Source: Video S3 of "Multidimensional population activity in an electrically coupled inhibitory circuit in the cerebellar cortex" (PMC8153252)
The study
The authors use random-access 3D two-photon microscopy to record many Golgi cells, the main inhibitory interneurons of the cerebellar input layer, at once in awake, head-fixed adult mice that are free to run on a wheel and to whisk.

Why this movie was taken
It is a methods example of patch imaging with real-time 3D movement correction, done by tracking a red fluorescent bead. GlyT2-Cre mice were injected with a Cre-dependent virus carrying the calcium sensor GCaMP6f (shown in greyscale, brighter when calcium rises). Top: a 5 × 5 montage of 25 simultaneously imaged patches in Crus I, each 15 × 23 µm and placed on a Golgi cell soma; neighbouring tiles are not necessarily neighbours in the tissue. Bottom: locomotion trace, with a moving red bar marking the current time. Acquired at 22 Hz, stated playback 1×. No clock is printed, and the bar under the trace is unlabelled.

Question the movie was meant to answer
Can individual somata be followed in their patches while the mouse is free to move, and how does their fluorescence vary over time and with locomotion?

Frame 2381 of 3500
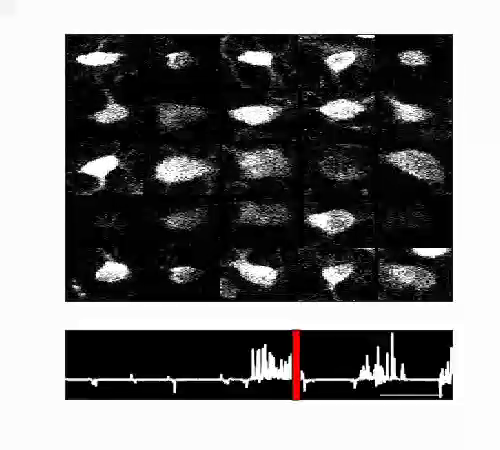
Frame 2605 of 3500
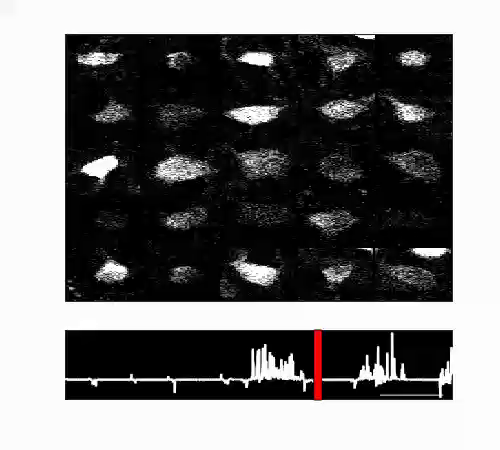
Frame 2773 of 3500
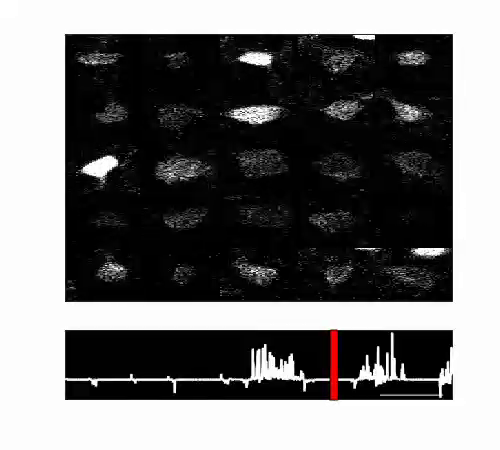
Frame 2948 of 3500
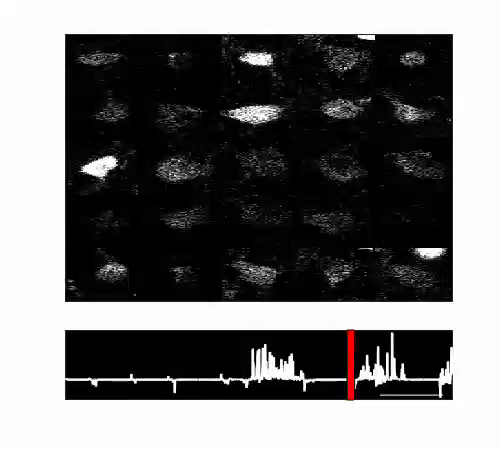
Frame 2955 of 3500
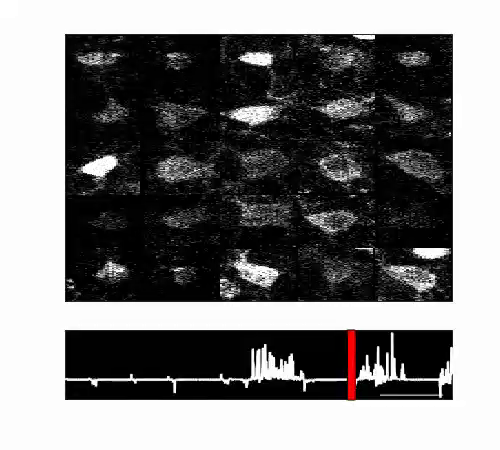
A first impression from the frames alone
Two Golgi cells behave as a movement-transition responder and a sustained run responder, in both runs. The ring-shaped soma brightens strongly at the fast steps (frames 246, 687, 1065, 1611, 2955) and at run onset. It is dim by frames 2096-2396 while the mouse still runs, brightens slightly near frame 2496 as the run closes, and ends the second run dim again (3494). The triangular soma barely gains at the steps, yet brightens and holds through the run (2096-2381, 3294-3494). Opposite trends at the same moment cannot come from bleaching or one common focus shift. Inference: Golgi cells may split movement onset/offset from movement maintenance, so granule cell inhibition would change its source during a bout. Adaptation, different mossy fibre inputs or growing inhibition of the first cell are alternatives. Only two runs are shown, and the ring-shaped soma rebounds in the second.

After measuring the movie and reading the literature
Neighbouring Golgi cells split brief movements from running
In one awake mouse, one inhibitory cerebellar cell brightened at five of five small movements and faded during two of two runs, while another changed little at the small movements and stayed bright through both runs; the paper already plots this kind of split for the whole group of cells.

Three tests this claim needs cannot be run here: a calcium-independent reference signal, a whisker trace, and onset, offset and speed regressors over many bouts. The movie holds one mouse, two runs and one stop, so cause and function stay untested.

What is seen is solid. Golgi cells inhibit the granule cells at the cerebellum's entrance, and almost all brighten together when the mouse moves; one shared component carries 78% of variance in 20 little-saturated tiles. Two cells depart from it in opposite ways. The ring-shaped cell jumps at five of five small movement episodes, by 62-101 grey levels, against 18-31 for the triangular cell. In run 1 it falls from 169 to 88 and then 61, while the triangle climbs to 208 and holds; in run 2 it falls from 145 to 83 with a partial recovery, while the triangle reaches 223. The ring cell still stays two to three times above rest in run 1.

Focus, bleaching and saturation explain this poorly. The ring keeps its outline and position as it fades, and rebounds at the next episode. A small axial part remains possible.

Several measurements weaken the wider claim. Only 2 of 20 tiles both respond at the episodes and fade in both runs; 3 of 20 keep growing in both. Cells such as R4C4 and R5C5 respond strongly at the episodes yet do not fade much. A tile that looks like the same triangular cell has the same time course (r=0.98) but a weaker departure. A step-minus-run index is repeatable (rho 0.77, n=18), but a plain late/early ratio is less so (rho 0.45), and my second component loses the episodes when the key cells are left out. Values form a continuum, not two classes.

'Transition responder' therefore goes too far. Offset rests on one rebound, coinciding with a backward wheel movement. Episodes begin with almost no wheel motion, so whisking or posture may drive them. In run 1 the ring cell's fall follows time rather than speed; in run 2 speed matters.

The source paper contains most of this. Figure S11 is this session, and its second mode peaks at small episodes and dips through three long runs. Figure 4A shows run-onset and sustained cells; transient and sustained classes are named for air puffs. Only the two-cell description is unwritten; a handover of granule cell inhibition remains conjecture. In macaques, burst and tonic granular-layer units are known. The finding is real, modest, and an unremarked instance of the paper's own result.

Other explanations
1. Axial or lateral focus shift: ring-cell shape, position (0.3 px or less) and focus kept; core/rim ratio 0.97 early, 0.99 late while both halve. That ratio does vary by state (0.85-0.99), so it is not a strict z test. Bright reference cells move 0.9 px or less between states. Bead tracking plus post-hoc correction used. Residual z component: 8%.
2. Bleaching: excluded as the cause; ring cell returns to 116 at the 2955 step.
3. Saturation or clipping: distorts ratios, cannot create opposite trends: under 3%.
4. Adaptation or inhibition within the ring cell: in run 1 the fall follows time (r -0.84), not speed once detrended (r -0.05); in run 2 detrended speed gives +0.59. Not separable from changed input; 35% as contributor.
5. Whisking or posture tuning with running-related suppression: fits steps that begin with little wheel motion, and the rebound at a backward wheel movement. Whisking not shown, so untested; 45% as main source.
6. Slow calcium build-up in the triangular cell: may add to its slow rise; cannot explain the ring-cell fall.

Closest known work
Nearest: PMC8153252 (source, opened): same session and phenomenon as population mode 2 (Fig S11D), example cells (Fig 4A, S2C), puff classes (Fig 5E). Left as new: only the per-cell description of two cells over two runs. 
PMC3869689 (opened, passages): macaque granular-layer interneurons around saccades, net-excited and net-inhibited groups with burst-tonic ratios 1.4 and 0.4; different animal and movement, units not identified as Golgi. 
PMC6136788 (opened, passages): putative Golgi cells in running mice among units tuned to step phase, speed and movement; no onset-versus-maintenance pair in the passages read. 
PMC11780355 (opened, passages): reducing GlyT2-cell activity narrows firing times around whisking onset; causal test, no identified Golgi recordings in the passages read.

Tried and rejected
Speed as sole driver of the ring-cell fall: rejected for run 1 (r -0.05 after detrending), not for run 2 (+0.59). Two discrete classes: not seen; late/early ratio runs from 0.45 to 1.75. Mode independent of these cells: failed for PC2 after leaving out ring, R4C5 and triangle, although PC3 then carries the steps. Step response implies fading: rejected by R4C4, R5C5, R5C2, despite a negative rank correlation over 20 tiles (-0.54 to -0.58). Video S2: strong common mode (71%) and mixed residuals; cannot test this pair. Repeated frames: none among kept frames.

